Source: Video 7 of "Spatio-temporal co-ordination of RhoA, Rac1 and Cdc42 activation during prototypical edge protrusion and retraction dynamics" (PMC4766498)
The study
The authors grow REF52 rat embryonic fibroblasts on fibronectin in a microfluidic chip, apply and wash out a pulse of a growth factor (PDGF) or a Rho kinase inhibitor, and use FRET biosensors to follow the activity of RhoA, Rac1 or Cdc42 together with F-actin.

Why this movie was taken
It is the Cdc42 recording for the PDGF pulse. A serum-starved cell expresses the Cdc42-2G FRET biosensor and Lifeact-mCherry, imaged by epifluorescence. Left: colour-coded FRET emission ratio, which reports Cdc42 activity (range 1 to 1.33; purple/blue appears to be low and red/white high, though no colour scale is printed). Right: F-actin in inverted contrast (darker is more signal). The '+ PDGF' mark at the right edge belongs to a bar that is red during the pulse; pulses in the study are described as 30 min (40 ng/ml PDGF in the inlet). The clock is hours:minutes, from 00:00 to 02:10, about 2 min per frame. Scale bar 10 µm.

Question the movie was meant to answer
Where in the cell is Cdc42 active before, during and after the PDGF pulse, and how does this relate to cell edge movement and F-actin?

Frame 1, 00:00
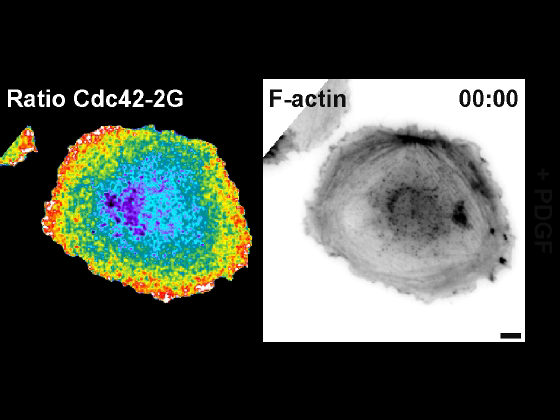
This serum-starved REF52 fibroblast, spread on fibronectin, is in its resting state: the PDGF mark is unlit, so the pulse has not begun. Cdc42 is a membrane-associated switch, turned on by GEFs and off by GAPs. In its GTP-bound form it can drive Arp2/3-dependent actin assembly through N-WASP and formin-driven filopodia, and it acts alongside Rac1, which drives lamellipodia, and RhoA, which drives myosin contractility. PDGF receptors signal through PI3K and GEFs to these GTPases, so the pulse tests whether Cdc42 activity rises, where, and whether it reverses on washout.

Even without PDGF, Cdc42 activity is graded, highest in a rim around most of the periphery and lowest over the cell centre, though cell thickness may contribute to this ratio gradient. Adhesion to fibronectin probably sustains this basal activity. The cell has no clear front: it is broadly rounded, with a slightly ruffled margin and actin bundles curving parallel to the edge, which suggests contractile tension. Where the densest bundle lies against the margin, the Cdc42 rim is weaker, perhaps because that edge is contractile rather than protrusive. Actin puncta over the centre and larger clumps toward one side could be endocytic or adhesive structures, or Lifeact aggregates; one frame cannot tell.

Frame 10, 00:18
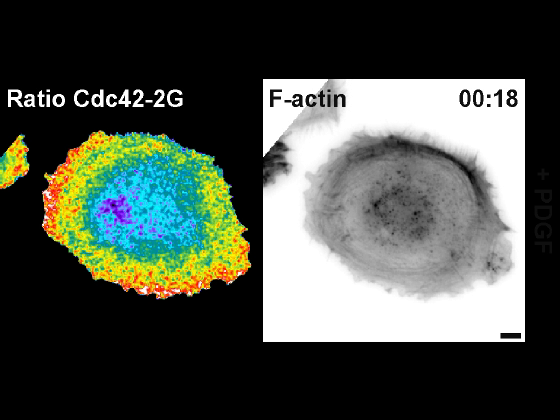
With the PDGF mark still unlit, this cell is remodelling spontaneously. The far end moves first: between 00:04 and 00:08 its edge pulls back several micrometres, leaving a pointed process, and its Cdc42 activity drops sharply. The adjoining flank follows more slowly. Its starting actin bundle loosens by 00:04, and from about 00:12 F-actin gathers again into a thick arc along the same margin. The edge then draws in, leaving fine spikes outside it that are probably retraction fibres still stuck to fibronectin. RhoA-driven myosin tension probably powers this, though neither is reported here. Most of the fall in Cdc42 activity along this flank is over by about 00:10, before the main inward movement. Low Cdc42 therefore precedes contraction there and could permit it, rather than simply resulting from it.

Just beyond the arc's end, a small lobe with high Cdc42 spreads from about 00:10–00:12, with actin puncta appearing inside it. Elsewhere the active rim and the low centre persist, so local switching, not a cell-wide change, is the baseline for judging PDGF. The large actin clumps seen at 00:00 vanished by 00:04, which argues against stable Lifeact aggregates.

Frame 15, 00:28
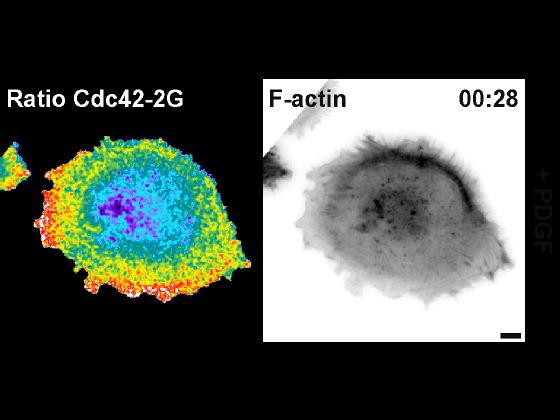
Still without PDGF, the cell is becoming more asymmetric: one flank is contractile while Cdc42 activity concentrates on the opposite side and along the base. The F-actin arc thickens and draws inward, widening its fringe of probable retraction fibres, and the finer concentric bundles elsewhere fade. Actomyosin tension is perhaps being gathered into this one cable.

The small lobe beyond the arc's end was a short-lived protrusion. Its puncta disperse by about 00:20, then it narrows to a pointed, actin-rich tip as its Cdc42 activity falls over several frames, so protrusion and Cdc42 activity decline together there. Across the cell, the once continuous active rim weakens next to the arc and breaks into patches. By 00:26–00:28 the strongest patches lie at small protrusions separated by indented edge. Short actin streaks behind one patch could be adhesion-anchored bundles.

Cdc42 can therefore redistribute within minutes without growth factor, so a PDGF effect must exceed this drift.

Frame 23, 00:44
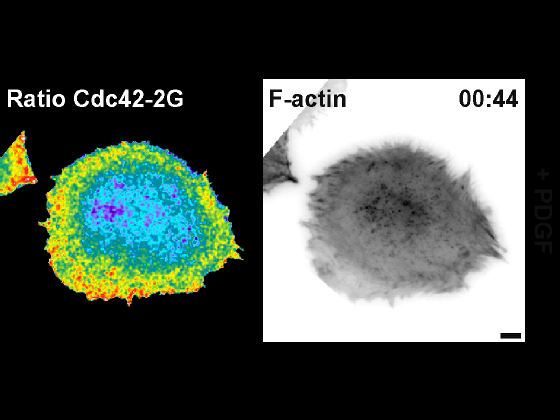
The asymmetry this cell had built up shrinks but does not vanish, still without PDGF. Its contractile arc thins from 00:30 and is a diffuse band of fine bundles by 00:34. Tension along that flank has probably relaxed, through lower myosin activity or cable disassembly, so the single cable was a transient state. At 00:42 a small Cdc42-rich protrusion appears on this flank, but by 00:44 it has narrowed to a spike; activity along the flank recovers only slightly and stays the lowest of the rim. Farther along, F-actin bundles converge on the pointed corner, which is probably anchored by adhesions.

On the opposite side, the strong Cdc42 patches fade gradually as that edge draws in slightly and gains short, spike-like actin bundles. The indented edge between this side and the base fills out by several micrometres with sparse F-actin. Its Cdc42 activity is only moderate but holds while the old peaks fall, so by 00:44 it is among the most active stretches: protrusion goes with retained activity rather than a new peak. The rim as a whole weakens clearly from about 00:34, and the footprint has shrunk by roughly 15% since 00:02. Peaks can thus be lost within about 15 minutes without any stimulus, so a loss of peaks alone would not signify a PDGF response.

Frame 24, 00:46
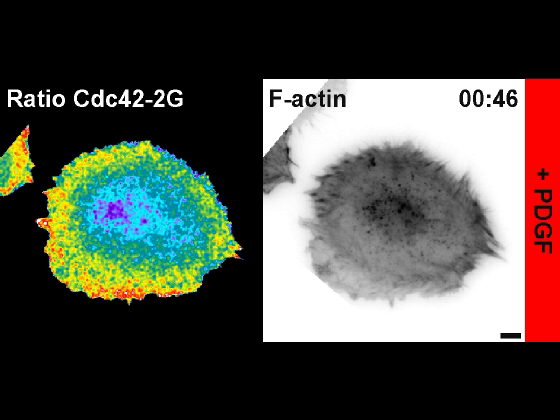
PDGF has just reached this cell: the mark is lit for the first time, so exposure has lasted about 2 min at most. In other fibroblasts, receptor phosphorylation and PI3K signalling can begin within that time, but no cell-wide rise in Cdc42 activity is visible yet, and the low centre and active rim persist.

The changes are local and opposed. On the formerly contractile flank, what remained of the brief 00:42 protrusion is reduced to fine spikes, probably retraction fibres, and Cdc42 activity falls slightly. A dense F-actin patch starts to gather between this flank and the pointed corner. The smaller F-actin increase elsewhere is a nearly uniform step that also brightens the surroundings just outside the cell, so it probably comes from the change of medium or recording rather than assembly. Along the base, high activity forms a somewhat more continuous band at the margin, without clear edge advance, and a small process with high activity pokes out below the neighbour.

Each change is within the range of the spontaneous remodelling already seen. Only persistence or spread would point to the growth factor.

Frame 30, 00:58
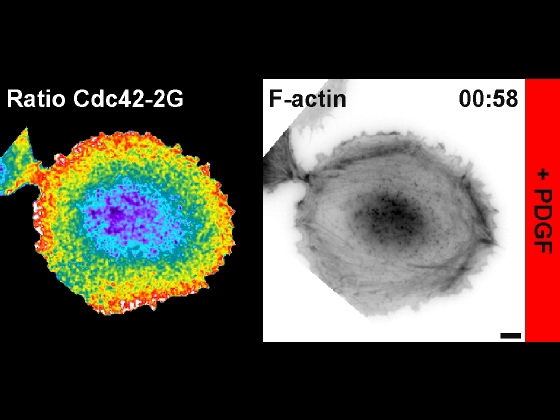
The cell is now responding to PDGF as a whole: Cdc42 activity rises around the periphery, and then the cell spreads in nearly every direction. The rise is already slight at 00:48 and clear by 00:50, while the footprint is still unchanged; spreading starts at about 00:52–00:54. The far side even draws in slightly until 00:52 as its activity climbs. Activation therefore leads protrusion by roughly 2–4 min, as expected of an upstream signal. By 00:58 an almost continuous high rim includes the flank where activity was low at 00:46, a breadth and persistence that exceed the earlier drift. PI3K-recruited GEFs probably activate Cdc42 and Rac1 at the membrane, though neither GEFs nor Rac1 is reported here; in another cell of this study, peripheral Rac1 also rises within minutes of PDGF, before spreading.

On the side facing the neighbour and along the upper margin, the spiky edge becomes a scalloped, F-actin-poor lamella with high Cdc42 activity. By 00:54 an actin arc lies behind it, so protrusion and probable contractile bundles now occupy separate zones. The pointed corner is largely absorbed as the edge fills in around it. From 00:54 the cell touches its neighbour. Part of the base now lies beyond the imaged field, so its straight limit there is not a cell edge.

F-actin signal condenses over the centre from 00:48 while the ratio there falls. Local thickening could contribute to both, so lower central Cdc42 activity is uncertain.

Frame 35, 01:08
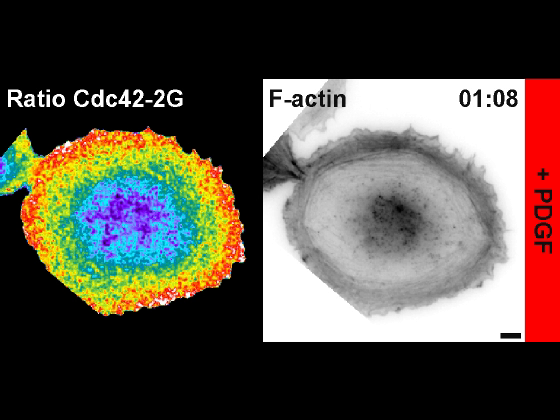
About 22 min into the pulse, the cell keeps spreading and reorganises its actin into a continuous peripheral band under the Cdc42-active rim. The scattered bundles along the base and at the former pointed corner fade. By 01:06–01:08 a belt of F-actin encircles the cell wherever its edge is in view, with fine bundles along its inner edge. The previously F-actin-poor lamella has filled in, probably through Arp2/3-driven assembly at the margin, with actin flowing inward and compacting into arcs; flow itself is not resolved here.

Below the contact with its neighbour, protrusion comes in two bursts. The edge had advanced until 00:58, nearly pauses while it draws up small dense actin foci, possibly adhesions or ruffles, then advances again as a broad lamella between 01:04 and 01:08. Cdc42 activity stays high there through the pause, so it seems permissive rather than setting the moment of advance.

The rim strengthens and widens until about 01:04, then holds, suggesting sustained signalling. Central F-actin thins to a looser cloud with puncta while the low-ratio zone enlarges slightly, so actin-rich thickening alone explains that low ratio less well.

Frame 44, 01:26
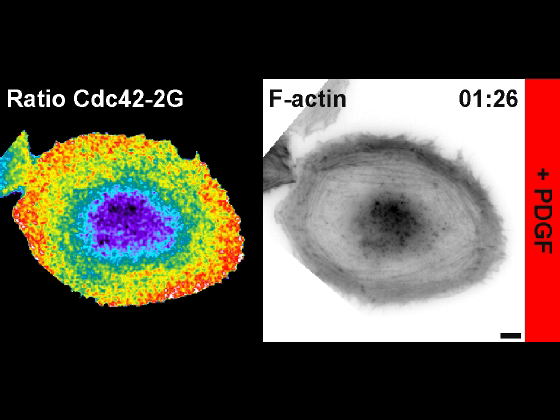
The cell moves from spreading to contracting and building arcs, although the PDGF mark stays lit. The visible footprint peaks at about 01:14 and then declines slowly. At about 40 min, exposure already outlasts the 30 min pulse described. Cdc42 activity eases along the middle of the base from about 01:14 and along the upper margin from about 01:20, while it stays high on the far side and on the side below the neighbour. That last side still pushes out, whereas the upper flank and part of the base draw in slightly, leaving fine spikes that are probably retraction fibres. Receptor downregulation or GAP activity could explain this partial adaptation, but neither is reported.

F-actin bundles multiply inside the peripheral belt and fill much of the formerly clear zone with concentric arcs by 01:24–01:26. This fits lamellipodial actin flowing inward and being compacted by myosin. RhoA is not reported here, but in another cell of this study its peripheral activity climbs through the PDGF pulse, so RhoA-driven tension alongside active Cdc42 is plausible.

The central low-ratio zone shrinks but deepens from 01:20 as central F-actin becomes denser, so my earlier argument against thickening there looks weaker; the drop may not reflect Cdc42 inactivation.

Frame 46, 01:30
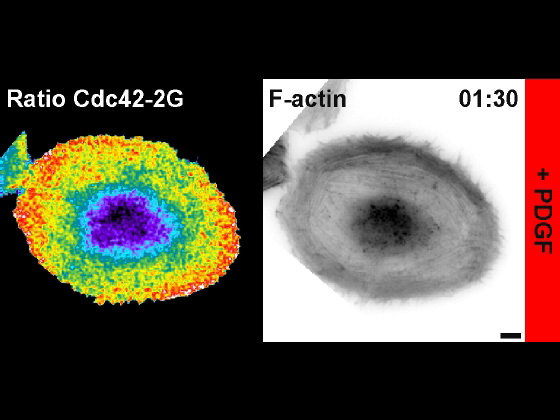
The cell's shift from spreading to contracting becomes more general, with the PDGF mark still lit. The edge draws in by 1–2 µm on the far side, along the upper flank and at part of the base, and fine spikes fringe more of the margin by 01:30, most likely retraction fibres. The side below the neighbour, still advancing at 01:26, stalls and turns spiky too. The neighbour also begins to pull back, and the contact between the two cells thins.

Cdc42 activity does not collapse with this retraction. The strongest activity on the far side narrows toward the margin, but stays high at the very edge, and activity near the contact is essentially unchanged. This weakens the earlier pairing of retraction with low Cdc42: under PDGF, active Cdc42 is not enough to keep an edge advancing, and myosin tension in the dense peripheral arcs may be overriding protrusion.

Central F-actin compacts further as the ratio there deepens, consistent with the cell body thickening as the periphery pulls in.

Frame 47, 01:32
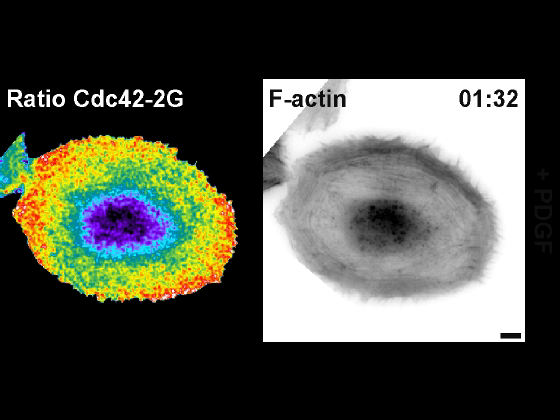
PDGF has just been washed out: the mark is unlit for the first time, after about 45 minutes of exposure by the clock rather than the 30 described. At most 2 minutes on, the cell keeps the state it built under PDGF, with no abrupt, cell-wide fall in Cdc42 activity. The active rim remains strong near the neighbour, on the far side and along the base, with at most slight thinning between the last two patches. Receptors that are still occupied or already internalised, and GTPases already loaded, could carry signalling past washout, though none of these is reported here.

The cell continues to draw in at the base, far side and upper flank, at about the pace seen just before, and short spikes, probably retraction fibres, still fringe the edge. The neighbour keeps retreating, leaving a narrower, paler contact. The concentric actin arcs and dense central F-actin persist. Because this contraction began before washout, it cannot be credited to PDGF removal; only a later, sustained loss of the Cdc42 rim would show reversal.

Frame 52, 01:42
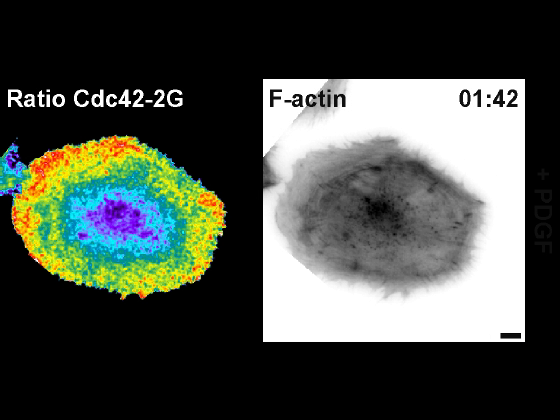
About ten minutes after washout, the cell is losing its PDGF-built organisation unevenly. From about 01:36 Cdc42 activity declines along the far side and base, faster than the slow easing under PDGF, while it stays high on the side facing the neighbour and along the adjoining upper margin. Once receptor input stops, GAPs probably outpace GEFs, but the patchiness resembles the polarity seen before PDGF, so washout alone may not explain it. The footprint has shrunk by about a tenth since 01:32, continuing the contraction that began under PDGF, and the shrinkage slows by 01:42.

The upper flank contracts between two corners: its margin straightens along a dense actin cable, and by 01:42 its Cdc42 activity is low, while a strong patch persists at the far corner. This restores the local pairing of contractile edge and low Cdc42. The neighbour has withdrawn until only a pale bridge joins the cells, and the side facing it becomes a smooth, rounded, F-actin-poor lamella.

Most concentric arcs fade by 01:40–01:42, leaving denser, diffuse F-actin with scattered puncta around the centre. As the dense central F-actin spreads outward, the low-ratio zone becomes shallower and broader. That is consistent with local thickness contributing to the ratio, though some recovery of central Cdc42 activity cannot be excluded.

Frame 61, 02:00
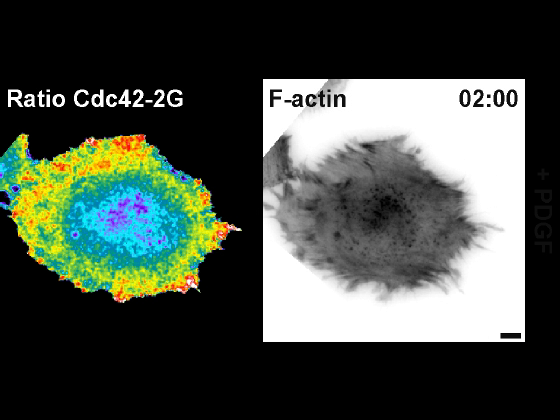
Nearly half an hour after washout, the cell has stopped shrinking and instead rebuilds its margin, reorganising F-actin from circumferential to radial. The footprint hardly changes between 01:42 and 02:00. From about 01:48 the margin breaks into short bundles pointing outward, probably adhesion-anchored and under myosin tension as in RhoA-driven contraction. The edge hollows between them, and the far side pulls into tapering tails, probably retraction fibres. This resembles the spiky margin seen just before PDGF, and suggests that tension is now balanced by adhesion.

Cdc42 activity falls late on the side facing the neighbour. Below the contact a lamella pushes out around 01:48–01:54, but its strongest activity comes to lie several micrometres behind the new margin, which itself is only moderate by 01:54; the whole region then fades to a patchy level by 02:00 as the lamella turns spiky and partly withdraws. The upper flank stays low while indenting, but its neighbouring corner stays high. Very high ratios at the far tips are uncertain because thin processes give little signal.

The internal actin arc fades by 02:00, and the central low-ratio zone becomes shallower. The neighbour, which had pulled back, advances again from about 01:52 and rebuilds the contact by 01:56.

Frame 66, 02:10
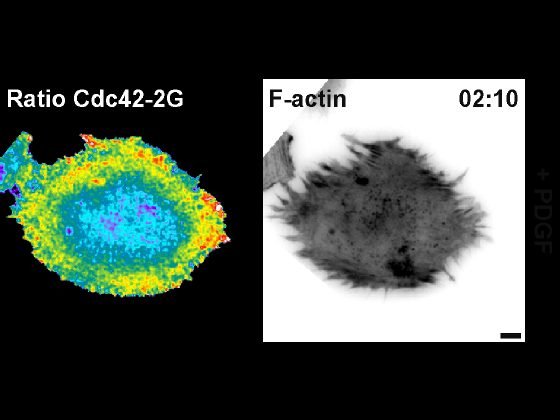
Nearly 40 minutes after washout, the cell loses most of its Cdc42-active rim but keeps one active edge, so reversal is broad yet incomplete. Activity declines gradually on the neighbour-facing side, which draws in, and the base falls to a moderate level. On the far side, the edge fills in between the tails as a blunt lobe with high activity from about 02:06. This makes the earlier high ratios there less likely to be purely a thin-process artefact. The upper flank's indentation also partly fills out, with activity recovering in patches.

Radial F-actin bundles sharpen around nearly the whole margin, probably pulling on adhesions under myosin tension, while central F-actin thins to puncta. Near the base, a small actin spot at 02:04 becomes a compact focus at 02:06, expands to a roughly ring-shaped cluster about 10 µm across at 02:08, then loosens; a smaller one appears near the upper margin at 02:10. These could be podosome-like rosettes or dorsal ruffles. The larger one shows no Cdc42 peak relative to its surroundings. In other fibroblasts PDGF-induced dorsal ruffles appear within minutes and resolve by about 15 min (PMC7653911), so a direct PDGF response is unlikely this late. Their rapid turnover suggests that the short-lived clumps at 00:00, one of which also opened toward a ring, were similar structures.

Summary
Cdc42 is switched on by GEFs and off by GAPs; its active form promotes actin assembly at the membrane. In this fibroblast, Cdc42 activity was highest in a peripheral rim and lowest over the centre. Before PDGF (00:00–00:44) the cell spontaneously shifted between contractile and protrusive edges, shrank by about 15% and lost much of its strong rim. PDGF arrived by 00:46. Cdc42 activity rose around the edge from 00:48–00:50, and spreading followed from about 00:52–00:54, forming a continuous high rim and a peripheral actin belt by 00:58–01:08. The footprint peaked at about 01:14. From about 01:20, with PDGF still present, concentric arcs multiplied and parts of the edge drew in, probably through myosin tension. Washout at 01:32 caused no immediate collapse. From 01:36 the activity declined patchily and arcs faded; shrinkage slowed by about 01:42, and by 02:00–02:10 the margin was spiky with radial bundles. The far side kept an active edge, so reversal was incomplete.

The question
The movie answers this partly. Where Cdc42 is active is clear: a peripheral rim before PDGF, strengthened and widened during the pulse, then patchily reduced after washout. High ratios filled roughly 55% of the visible rim at 00:00, under 20% at 00:44, about 90% at 01:04–01:10 and about 20% at 02:10. The strongest resting stretches matched the PDGF level, so PDGF mainly made the rim continuous and wider. The link to PDGF is plausible but not proven, because drift was large in this single cell and there is no unstimulated control of the same length. With edge movement the relationship is real but loose: the rise preceded spreading by about 2–4 min, activity stayed high through a pause in advance below the contact (00:58–01:04) and at retracting edges (01:30), and a late lamella (01:54) carried its peak behind the margin. A circumferential F-actin belt accompanies high activity and radial bundles accompany its loss. In other single cells of the study, peripheral Rac1 and RhoA also rise during PDGF, so Cdc42 is unlikely to act alone. Thickness may contribute to the low central ratio, part of the base left the imaged field, and the lit mark lasted about 45 minutes, not 30.

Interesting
First, the neighbour's visible margin became less Cdc42-active from about 00:46, before contact at 00:54, partly recovered while touching (01:18–01:28), and was lowest while it pulled back to a pale bridge (01:38–01:50). It rose again as contact was rebuilt by 01:56. Contact therefore does not simply suppress Cdc42; activity follows the neighbour's own withdrawal and return more closely. Confidence is low, since only a changing fragment is visible and thin edges give unreliable ratios. Compare touching and isolated cells under PDGF, with whole neighbours in view.

Second, the edge retracted from about 01:26–01:30 while Cdc42 stayed high at parts of the margin. Myosin tension may override protrusion. The mismatch is moderately certain, its cause a guess. Image RhoA and Cdc42 sensors together, and inhibit Rho kinase at this phase.

Third, a compact actin focus grew near the base from 02:04–02:06 and became a ring-shaped cluster at 02:08, without a Cdc42 peak; similar clumps vanished by 00:04, before PDGF, so they do not need it. It could be a podosome-like rosette or dorsal ruffle. Its rapid turnover is clear, its identity uncertain. Test with TIRF imaging, cortactin and Tks5 markers, and matrix-degradation assays.

